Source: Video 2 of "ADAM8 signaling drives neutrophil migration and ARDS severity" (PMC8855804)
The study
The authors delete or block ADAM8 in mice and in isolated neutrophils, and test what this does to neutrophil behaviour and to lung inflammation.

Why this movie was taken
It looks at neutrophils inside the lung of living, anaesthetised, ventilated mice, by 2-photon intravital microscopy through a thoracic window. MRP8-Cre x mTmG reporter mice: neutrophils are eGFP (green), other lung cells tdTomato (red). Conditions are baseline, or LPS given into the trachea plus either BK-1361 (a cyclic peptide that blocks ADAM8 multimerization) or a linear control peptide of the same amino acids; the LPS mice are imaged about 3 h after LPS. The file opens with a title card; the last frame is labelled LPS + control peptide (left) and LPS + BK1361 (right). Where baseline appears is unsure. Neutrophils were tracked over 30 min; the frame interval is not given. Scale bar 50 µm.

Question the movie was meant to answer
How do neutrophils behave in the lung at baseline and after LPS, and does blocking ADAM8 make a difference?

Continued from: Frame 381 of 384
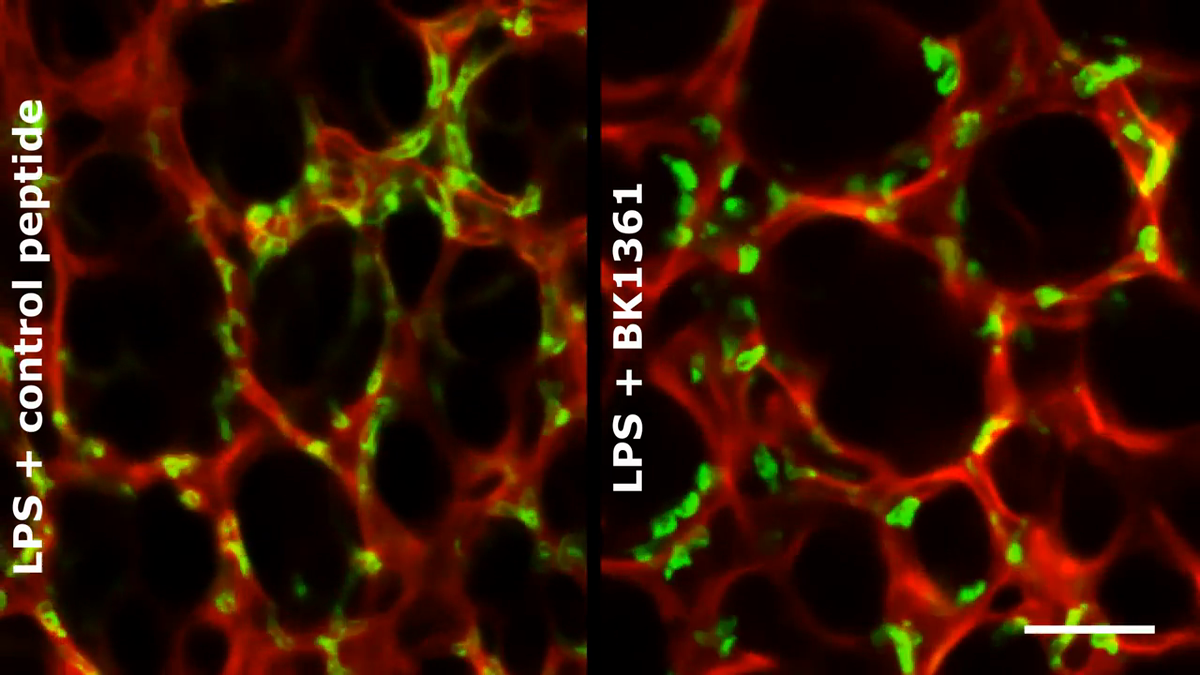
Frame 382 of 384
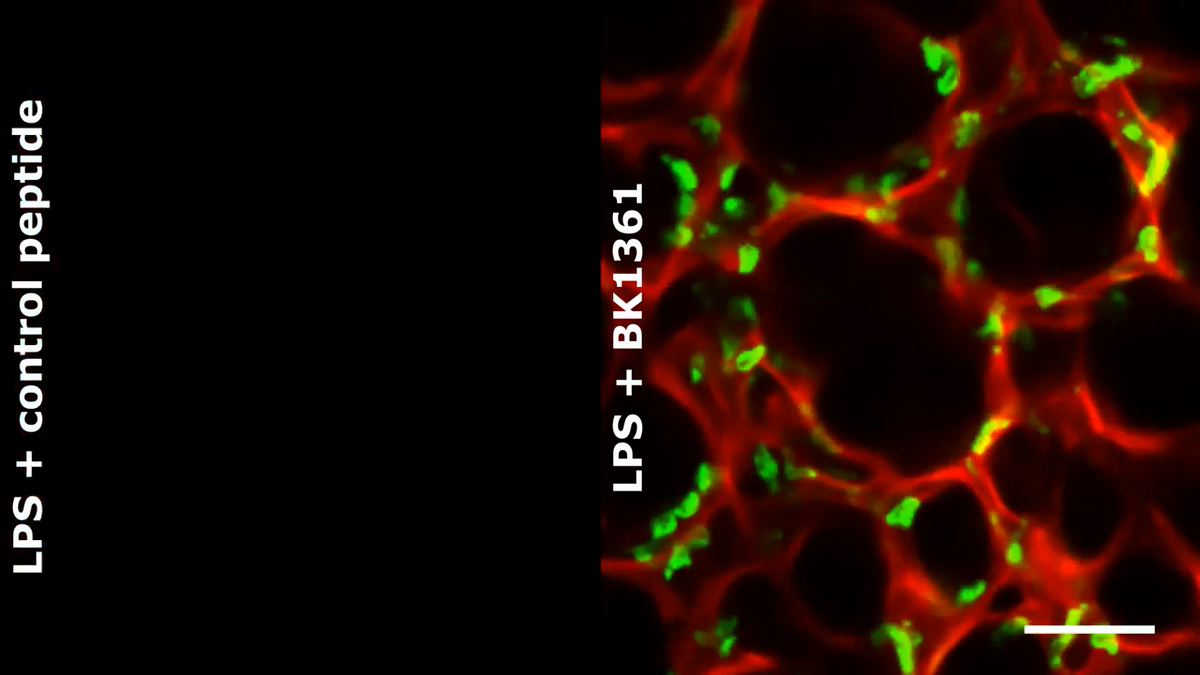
This step gives no information about neutrophil behaviour in either lung. The BK-1361 view repeats its previous image, so the unchanged file of cells left of the central alveolus and the unchanged cells on its walls are not evidence that neutrophils pause.

The control lung's neutrophils and septa vanish together because that recording has ended, which is not a loss of cells. They were still lodged along the alveolar walls when last seen, including the crowded group above the central alveolus.

Both lungs have by now been shown in about 160 distinct images, so their intervals are probably similar and single-cell steps can be compared roughly. The faster turnover of occupied sites with ADAM8 blocked remains an impression from one field per condition. It is compatible with weaker adhesion or more frequent crawling, and needs the tracked speeds to settle it.

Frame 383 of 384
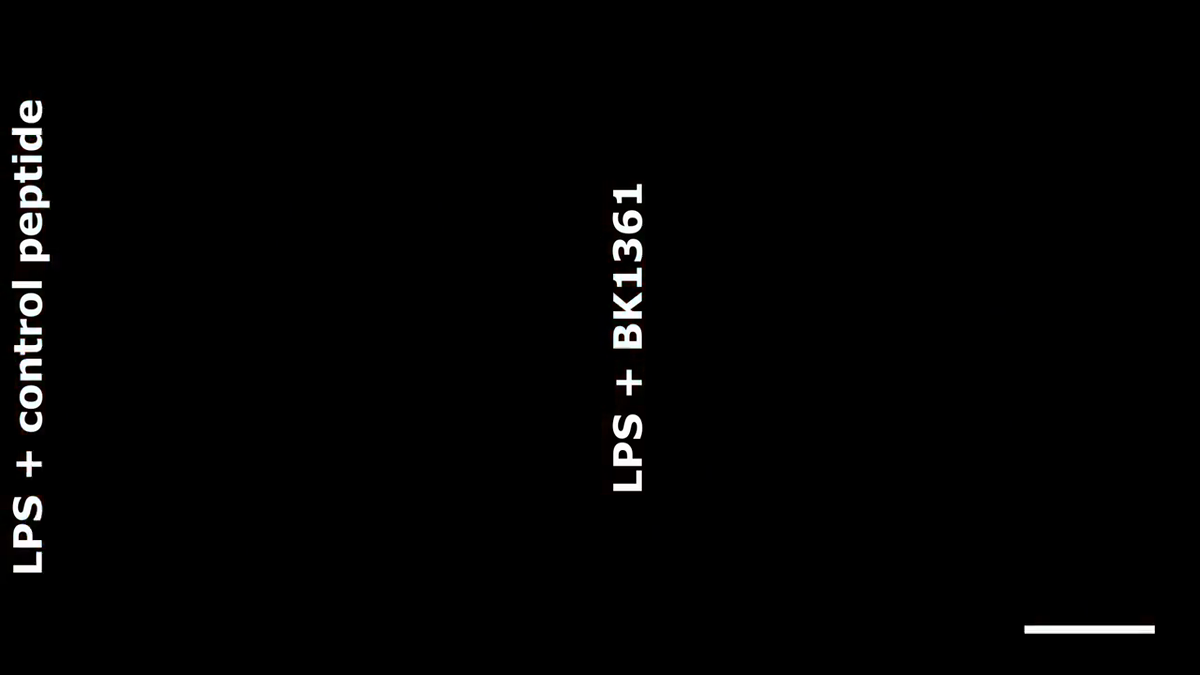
The BK-1361 lung's recording has now ended too: neutrophils and septa vanish together, so this says nothing about cell loss. When last seen, eGFP neutrophils still lined the alveolar walls, some compact at junctions, some stretched along septa, and several in file left of the central alveolus. ADAM8 blockade had therefore not cleared them from this field.

Overall, LPS-treated lungs held similar numbers of neutrophils in or beside the septa at the start, and eGFP signal rose toward the end in both. Cells crawled 15–30 µm at a time, met, clustered, separated and held in both conditions. With BK-1361 the occupied sites usually turned over faster, though not through the middle of the movie. Reduced ADAM8 cleavage of adhesion molecules or altered integrin-dependent grip might explain this, but neither was measured. With one field per condition and no baseline shown, tracked speeds and replicate mice must decide.

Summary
Alveolar septa hold neutrophils in narrow capillaries. From other work, these cells repeatedly stop, elongate and move on there (PMC13419584), and LPS-induced cytokines stiffen them and promote adhesion and exit. Each lung is shown in about 160 distinct images; if they span the stated 30 min, one image lasts roughly 11 s.

By frame 116, about 3 h after LPS, eGFP neutrophils lined the tdTomato septa in similar numbers in both lungs. In the control lung most cells held, but some crawled: nearly 30 µm in eight images (143–156), 15–20 µm by 198, and about 25 µm by 340 after a long hold. A group at one corner formed by 261 and lasted; a clump formed by 369 and dissolved by 381.

With BK-1361, neutrophils repeatedly stretched, crawled and rounded up (161–381). A chain formed by 213 and dispersed by 230; a clump near 20 µm wide formed by 340 and broke up by 354. One round cell stayed lodged for much of the movie, and a file of cells persisted from 369. eGFP area rose late in both lungs, and no cluster visibly became self-amplifying.

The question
Partly. After LPS, neutrophils occupy the septa and alternate between holding and crawling in both conditions. BK-1361 abolishes neither. This pair of fields gives no sign that BK-1361 lowers accumulation: counts and eGFP area are similar at the start and not lower with BK-1361 at the end. Occupied sites turn over faster with BK-1361 early and late (correlation of eGFP positions 0.71 against 0.52 across 118–143, and 0.52 against 0.36 across 299–319), but about equally from 213 to 276. Control septa shift more in focus, which would exaggerate control turnover, so the difference is probably real in these fields. Single-cell steps look alike, pointing to how often cells move more than how fast. Without vessel or airspace labels, transmigration cannot be judged. The file contains no baseline; frames before 116 are a title card. Tracked speeds and replicate mice are needed.

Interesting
1. With BK-1361, neutrophils repeatedly use the wall and junction below the central alveolus (213, 254, 276–284), sometimes in opposite directions (230, 299). This could mark a capillary junction or local attractant. I am moderately sure of the reuse, but not of cell identities. Test with a plasma dye, flow tracking and photoconvertible neutrophils.

2. Clusters form and dissolve in both lungs (BK-1361: 213–230, 340–354; control: 354–381), while one control corner group lasts from 261. Swarm signals may be weak or quickly terminated, or cells may simply queue at bottlenecks. Dispersal is fairly sure; any ADAM8 role is not. Compare contact lifetimes in control and ADAM8-deficient neutrophils, with and without LTB4-receptor blockade, in volumetric movies.

3. Holding and crawling neutrophils lie side by side in both fields (143–161, 178, 354), suggesting differences in activation, adhesion or capillary width. ADAM8 can shed PSGL-1 and L-selectin (PMC9995898), so blockade might change how often cells are released. The coexistence is fairly sure, though focus can mimic departures. Test by imaging active integrins and calcium alongside vessel diameter, then blocking Mac-1 or LFA-1.

